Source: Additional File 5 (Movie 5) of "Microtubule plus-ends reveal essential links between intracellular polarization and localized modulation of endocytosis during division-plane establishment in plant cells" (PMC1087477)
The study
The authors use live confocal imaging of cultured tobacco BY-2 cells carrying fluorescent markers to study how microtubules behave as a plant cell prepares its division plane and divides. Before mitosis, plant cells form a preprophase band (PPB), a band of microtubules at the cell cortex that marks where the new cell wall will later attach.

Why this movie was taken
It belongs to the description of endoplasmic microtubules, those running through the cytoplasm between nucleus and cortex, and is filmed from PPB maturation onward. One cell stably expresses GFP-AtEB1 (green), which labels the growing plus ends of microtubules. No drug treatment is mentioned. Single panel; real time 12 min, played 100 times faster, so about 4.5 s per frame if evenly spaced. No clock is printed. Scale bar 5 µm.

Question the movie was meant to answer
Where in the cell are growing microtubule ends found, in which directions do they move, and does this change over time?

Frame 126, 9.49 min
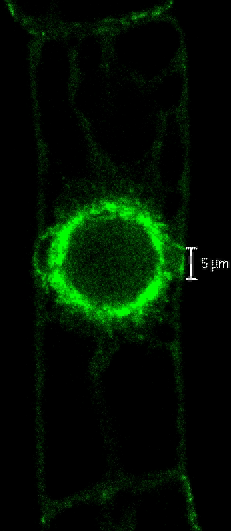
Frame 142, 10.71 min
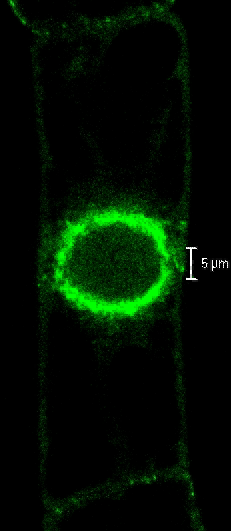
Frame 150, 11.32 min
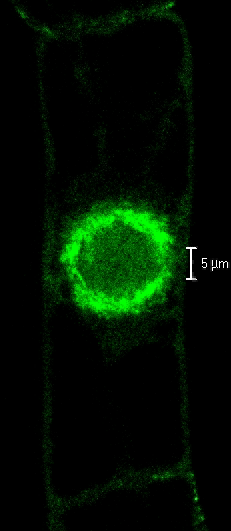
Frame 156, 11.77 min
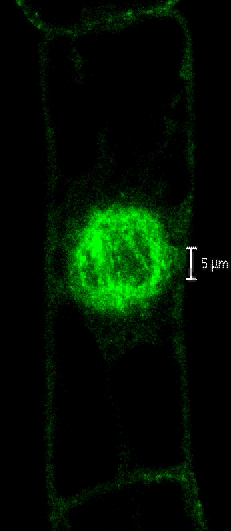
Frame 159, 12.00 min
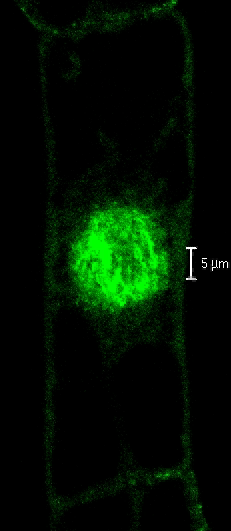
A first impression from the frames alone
The nucleus may leak soluble AtEB1 before microtubules enter it. Seen: even haze rises inside the nucleus from about 10.8 min, including at the centre. The first patches inside the rim come about half a minute later, and streaks cross the interior only by 11.8 min. The end walls do not brighten in parallel. Established: soluble proteins can enter before large assemblies once pores or membrane are partly opened. Inference: envelope breakdown here has a leaky stage, in which EB1 and probably tubulin enter first, followed by opening to the perinuclear array. The delay could also be the time needed to build up tubulin inside before polymerisation can start there. Out-of-focus light from the rim remains a rival explanation.

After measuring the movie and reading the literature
Dividing nucleus fills with haze before microtubules enter
In one dividing tobacco cell, a diffuse haze of a microtubule-end protein more than doubled inside the nucleus over about half a minute before any microtubule could be made out there, as might happen if the nuclear envelope had become leaky, although leakiness itself was not tested.

The decisive test of a leaky envelope, an inert tracer with an envelope marker in a z-stack, cannot be run on these movies. What can be shown is an order of events, in 2 of 2 cells that were filmed through this step, one per marker.

As the main cell leaves prophase, its nucleus sits inside a bright shell of growing microtubule ends. The central disc is steady at 31 grey levels for frames 121-139, starts to rise at about frame 141 and reaches 74 by frame 148. Walls and vacuole do not brighten, nor does the unclipped shoulder outside the rim by more than a few levels. The rise is nearly even from 0.1 to 0.8 of the radius, alike in four quadrants, and adds no texture; the same texture test finds the later streaks. The first patch inside the rim comes at frames 149-150, and chords cross by 155-156. The delay to the first patch is 8-10 frames, roughly 32-45 s.

In Additional File 11, a drug-treated cell with GFP-MAP4, a nearly black interior fills from frames 24-25 and fingers appear at about 29-30.

Several measurements speak for caution. The rim reaches the display ceiling, so its flatness is partly clipping. Core and rim were correlated earlier, and the nuclear level drifted earlier without envelope opening. The very centre lags by a few levels. The File 11 haze is graded from the rim inward, and a filament lies inside that outline before the haze. The nucleus flattens and rounds up over these frames. Blur from above or below is therefore disfavoured but not excluded.

The simplest reading is entry of diffusible protein through a boundary that has become permeable (inference, about 70%). A leaky stage distinct from a later larger opening is not shown: the wait could be time to assemble microtubules after one opening. Tubulin entry is assumed. Whether the haze exceeds the free cytoplasmic pool cannot be told.

The passages read in the source paper do not mention this, and its figures jump from dark nucleus to spindle. The principle is known: in C. elegans oocytes tubulin fills the nuclear space upon fenestration, then forms microtubules. Tubulin is exported from BY-2 interphase nuclei, and a plant review describes microtubules penetrating the envelope, without a soluble stage in the passages read. This is a likely plant case of a known sequence: sound as an observation, open as a mechanism.

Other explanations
1) Out-of-focus light from rim or caps (about 12%). For: core-rim slope 0.10, r=0.89 over f85-139; clipped rim; the nucleus changes shape (height/width 0.85 at f144, 0.99 at f150; mean radius about 50 to 47 px by f148); File 11 haze is graded. Against: outer shoulder hardly changes, core is >5 um from the in-plane rim, haze is nearly even. No z-stack to exclude it.
2) Unresolved short microtubules spread through the interior (about 8%). For: fast comets below resolution would not add texture. Against: no excess structure until f149-153.
3) Regulated import or loss of export with the envelope intact (about 8%). For: nuclear GFP-AtEB1 was present, and varied, earlier. Against: abrupt onset, and MAP4 also enters in the other cell.
4) Shrinkage (about 1%): radius 50 to 47 gives about 1.2-fold, not 2.4-fold.
5) Gain or display (about 1%): walls and vacuole do not brighten.

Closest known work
Nearest, opened: PMC11222656. In C. elegans oocytes tubulin rises in the nuclear volume at envelope fenestration (10/10 sequences), then forms a microtubule cage and spindle; it concentrates even with nocodazole. Same: diffuse pool first, microtubules after. Differs: animal oocyte, tubulin, with an envelope-leak marker. PMC6451007 (opened): tubulin is exported from BY-2 interphase nuclei and is proposed to reach chromatin when the envelope opens at mitosis; no timing of entry. PMC6527396 (opened): plant review; pore permeabilisation first is described for animals; in BY-2 spindle microtubules penetrate the envelope, then it fragments, with tearing near the PPB; no soluble stage in the passages read. Abstract only: PMC8834467 (pores open to tubulin before spindle assembly in Dictyostelium, Aspergillus), PMC4700127 (AtEB1c nuclear, unlike the other two), PMC9031645 (maize meiosis). Not available: PMC2172766 (starfish). Left as new: this order of diffuse AtEB1/MAP4 signal and visible microtubules in tobacco cells, with a delay for one cell.

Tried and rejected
Dropped: accumulation of EB1 above cytoplasmic level. The patch below the nucleus reads 11-25 against core 48-85, but it already read about 13 against 31-34 before the rise, so it is not a fair measure of the free pool; the brightest perinuclear patches (64-71 at f144-148, some with comets) are close to the core's 74. Rejected: gain change; shrinkage. Not rejected outright: blur. Inward diffusion front: not seen as a graded rise in the EB1 cell apart from the lagging innermost tenth, but a gradient is seen in File 11, where black-level clipping also hides low signal. File 11 has held and near-duplicate frames (26/27), so its delay is only roughly 4-5 displayed frames, about 2 min at nominal rate. Files 4, 6, 8 and 9 gave no test.

